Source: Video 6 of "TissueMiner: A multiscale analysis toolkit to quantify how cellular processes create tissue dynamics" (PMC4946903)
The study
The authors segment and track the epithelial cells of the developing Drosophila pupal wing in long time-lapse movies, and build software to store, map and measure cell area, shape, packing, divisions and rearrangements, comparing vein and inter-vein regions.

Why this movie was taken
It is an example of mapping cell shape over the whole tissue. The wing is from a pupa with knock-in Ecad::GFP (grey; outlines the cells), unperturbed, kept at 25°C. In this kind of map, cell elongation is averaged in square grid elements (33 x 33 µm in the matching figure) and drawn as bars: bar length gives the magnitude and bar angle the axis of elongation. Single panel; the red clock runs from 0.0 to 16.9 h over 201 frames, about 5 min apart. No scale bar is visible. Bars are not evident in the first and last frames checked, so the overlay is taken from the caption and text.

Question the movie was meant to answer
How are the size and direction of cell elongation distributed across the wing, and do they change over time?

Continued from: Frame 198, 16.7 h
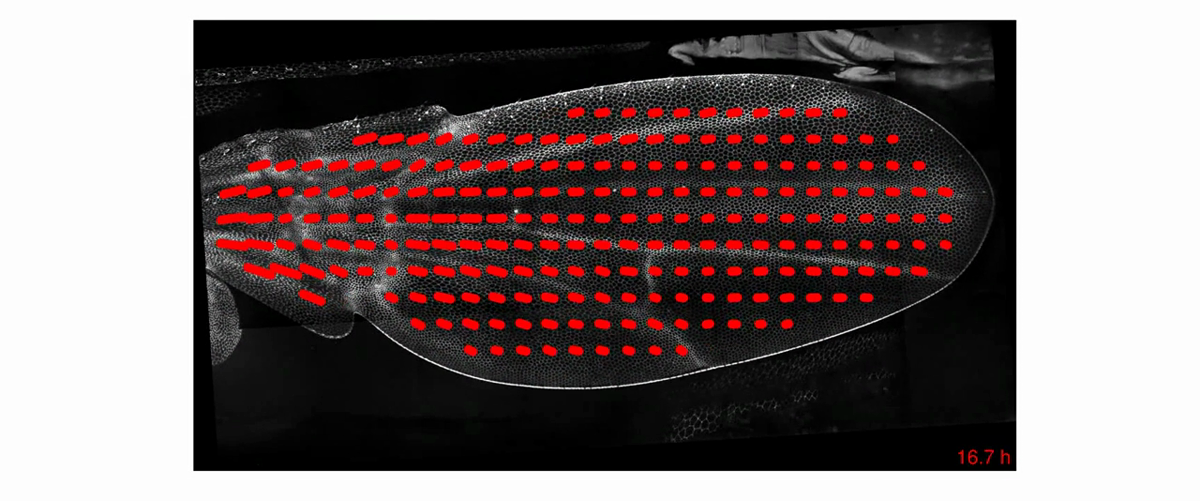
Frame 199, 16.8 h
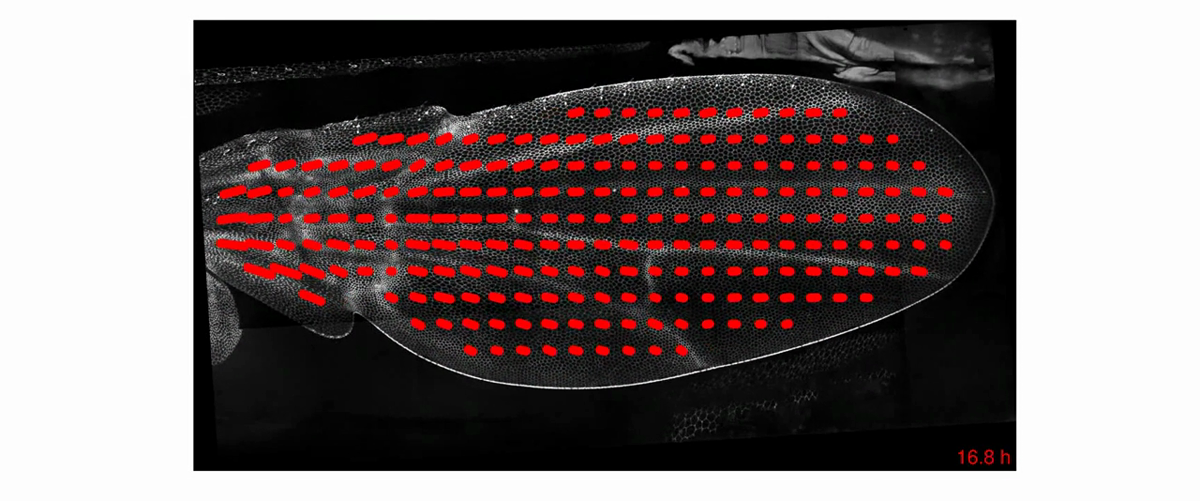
The blade's cells hold their shape over these five minutes. Bar lengths and angles match the previous frame within flicker, and the anterior crossvein patch, the L3 sensilla and the margin stay in place. As slow change was also invisible at this interval early on, this alone does not show that remodelling has ended, but it fits the near-stall of the last hours.

The cells keep a graded residual stretch, strongest in the central blade near the hinge and weak distally. Its axis fans gently: cells along proximal L2 lengthen parallel to that vein, and those around L5 tilt the opposite way. Oblique elongation therefore is not special to L5, as my earlier notes implied. It may reflect vein mechanics, or simply tissue lines converging toward the narrow hinge. Each grid square mixes vein and inter-vein cells, so this map cannot separate the two.

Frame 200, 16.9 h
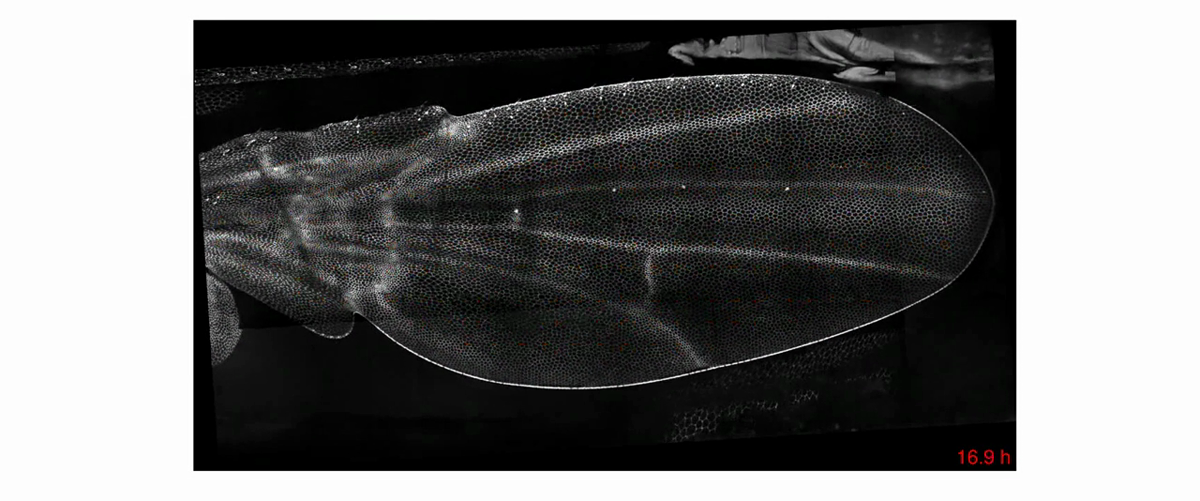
The wing's cells hold their shape through the last five minutes: the outlines, the L3 sensilla, the anterior crossvein sensillum and the margin all stay in place. The elongation bars are simply not drawn on this frame, so their absence does not mean that the cells have become round.

The bare outlines show what the averages blended. Cells along L2 and L4 have smaller apices and brighter junctions than the larger inter-vein polygons, and a short bright track links the sensillum to L4, which supports its identification at the anterior crossvein. The transverse bright band near the hinge consists of small, crowded cells. This favours a difference in packing as part of the reason for its weak elongation, though it does not exclude local mechanics.

Narrowed apices and concentrated E-cadherin probably reflect vein differentiation. The blade therefore ends longer and narrower, with its cells only partly relaxed. Length kept while cells round up fits neighbour exchange having replaced much of the cell stretch, although exchange itself is inferred and the movie cannot show whether the new length is permanent.

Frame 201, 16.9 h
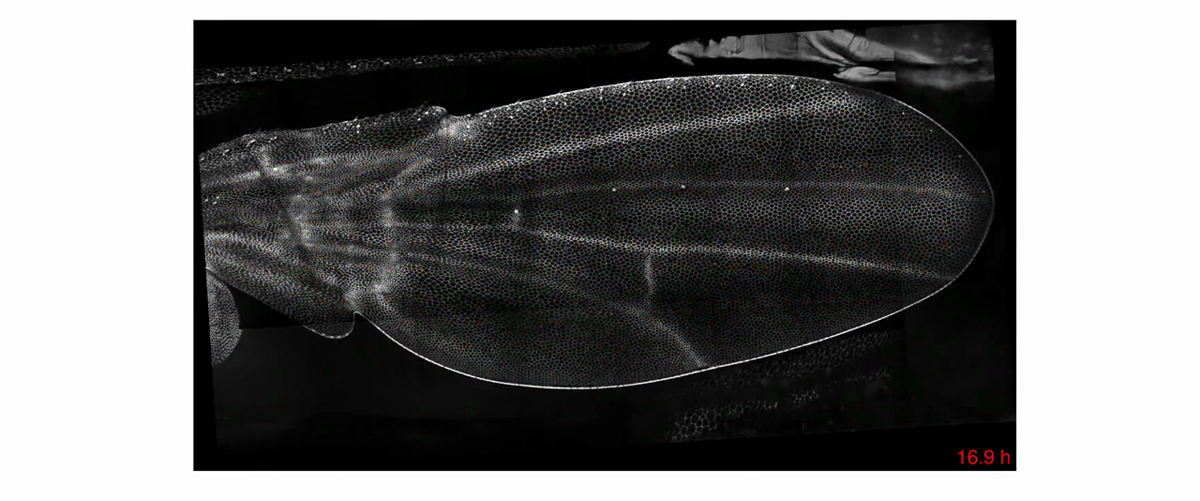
The wing's cells show no change here: the junctional network, the anterior crossvein sensillum, the transverse band and the posterior notch all stay in place. The clock still reads 16.9 h, but this is probably the next five-minute step rounded to the same value. So short an interval cannot show that remodelling has stopped; that rests on the slowing over the preceding hours.

The proximal outlines bear on the pulling mechanism. Cells proximal to the transverse band are hinge cells, and their apices are much smaller and denser than those of the blade's inter-vein cells. The size difference is largely acquired: followed back to the start, this hinge tissue was roughly twice as long along the proximal-distal axis, and much of it had large apices like the blade's, although cells in the posterior corner were small from the outset. The hinge therefore shrank while the blade was drawn toward it. Division as well as contraction may have reduced apical size, and no force is measured.

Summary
The pupal wing is a sheet of cells coupled through E-cadherin junctions, so pulling at one end spreads as stretch, flow and rearrangement. At 0.2 h elongation was ordered only proximally, mostly in prospective hinge; in the blade it was weak and mixed. From about 1 to 6 h the hinge shrank, the blade narrowed, tissue flowed hingeward against a nearly fixed tip, and cells stretched proximal-distally, those at the tip last. Elongation then peaked in a wave: near 5.5 h at the tip, 6-7 h through the distal blade, and about 10 h next to the hinge. The blade still extended as distal cells relaxed. Published analysis explains this turn: neighbour exchanges first oppose blade extension, adding to cell stretch, then reorient along the long axis at about 22 h of pupal life (PMC4574473), near 7 h on this clock. Flow nearly stalled after 12-14 h. By 16.9 h veins were distinct, and the L3 sensilla spanned roughly 50% more length than at the start. In other work hinge contraction against Dumpy anchorage helps to drive this, alongside active exchanges in the blade; the movie shows the hinge shrinking, but neither force nor individual exchanges.

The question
Cell elongation is uneven and changes over time. It begins weak and mixed across much of the blade, with splayed axes in the hinge region (0.2 h). It then aligns proximal-distally (3.3 h), becomes long and nearly uniform in direction distally (5.8-7.7 h), and shrinks to a graded remnant, strongest in the central blade near the hinge (16.7 h). Direction largely outlasts magnitude, and the axis fans toward the margins. The movie answers clearly for pattern and timing, but only partly for size: bars have no scale, and fixed squares average over vein and inter-vein cells and let tissue flow through. The first two and last two frames lack bars, and causes remain inferred.

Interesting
1. Extension is graded and staggered. Along L3, the outer sensillum gap grows about 60% and the inner about 35%. By 3.3 h the outer gap has already grown by more than a fifth, while the inner is unchanged and the tissue from the inner sensillum to the anterior crossvein patch has shortened. Apical area along L3 falls in the same wing, so larger apices do not explain it. Distal tissue may be more deformable, or early exchanges may shorten the proximal blade. I am confident of the gaps, not the cause. Tracking divisions and exchanges between sensilla would test it.

2. A band of small, weakly elongated cells moves hingeward with the tissue. It traces back to the transversely elongated strip at 0.2 h, and the most elongated blade cells end up just distal to it. It may be a mechanically distinct boundary at the hinge. I am confident of the transport, less of the mechanics. Laser cuts on either side, with myosin imaging, would test it.

3. L4 sharpens mainly between about 7 and 10 h, while the blade is still extending, and the posterior crossvein also appears then. This coincides with the turn from cell stretching to relaxation, not with the later stall of flow. Vein differentiation may share a schedule with that turn, or relaxing inter-vein cells may simply leave veins standing out; my confidence in either link is low. Shifting the timing of relaxation, by severing the hinge or in *dumpy* mutants, would show whether vein sharpening shifts with it.

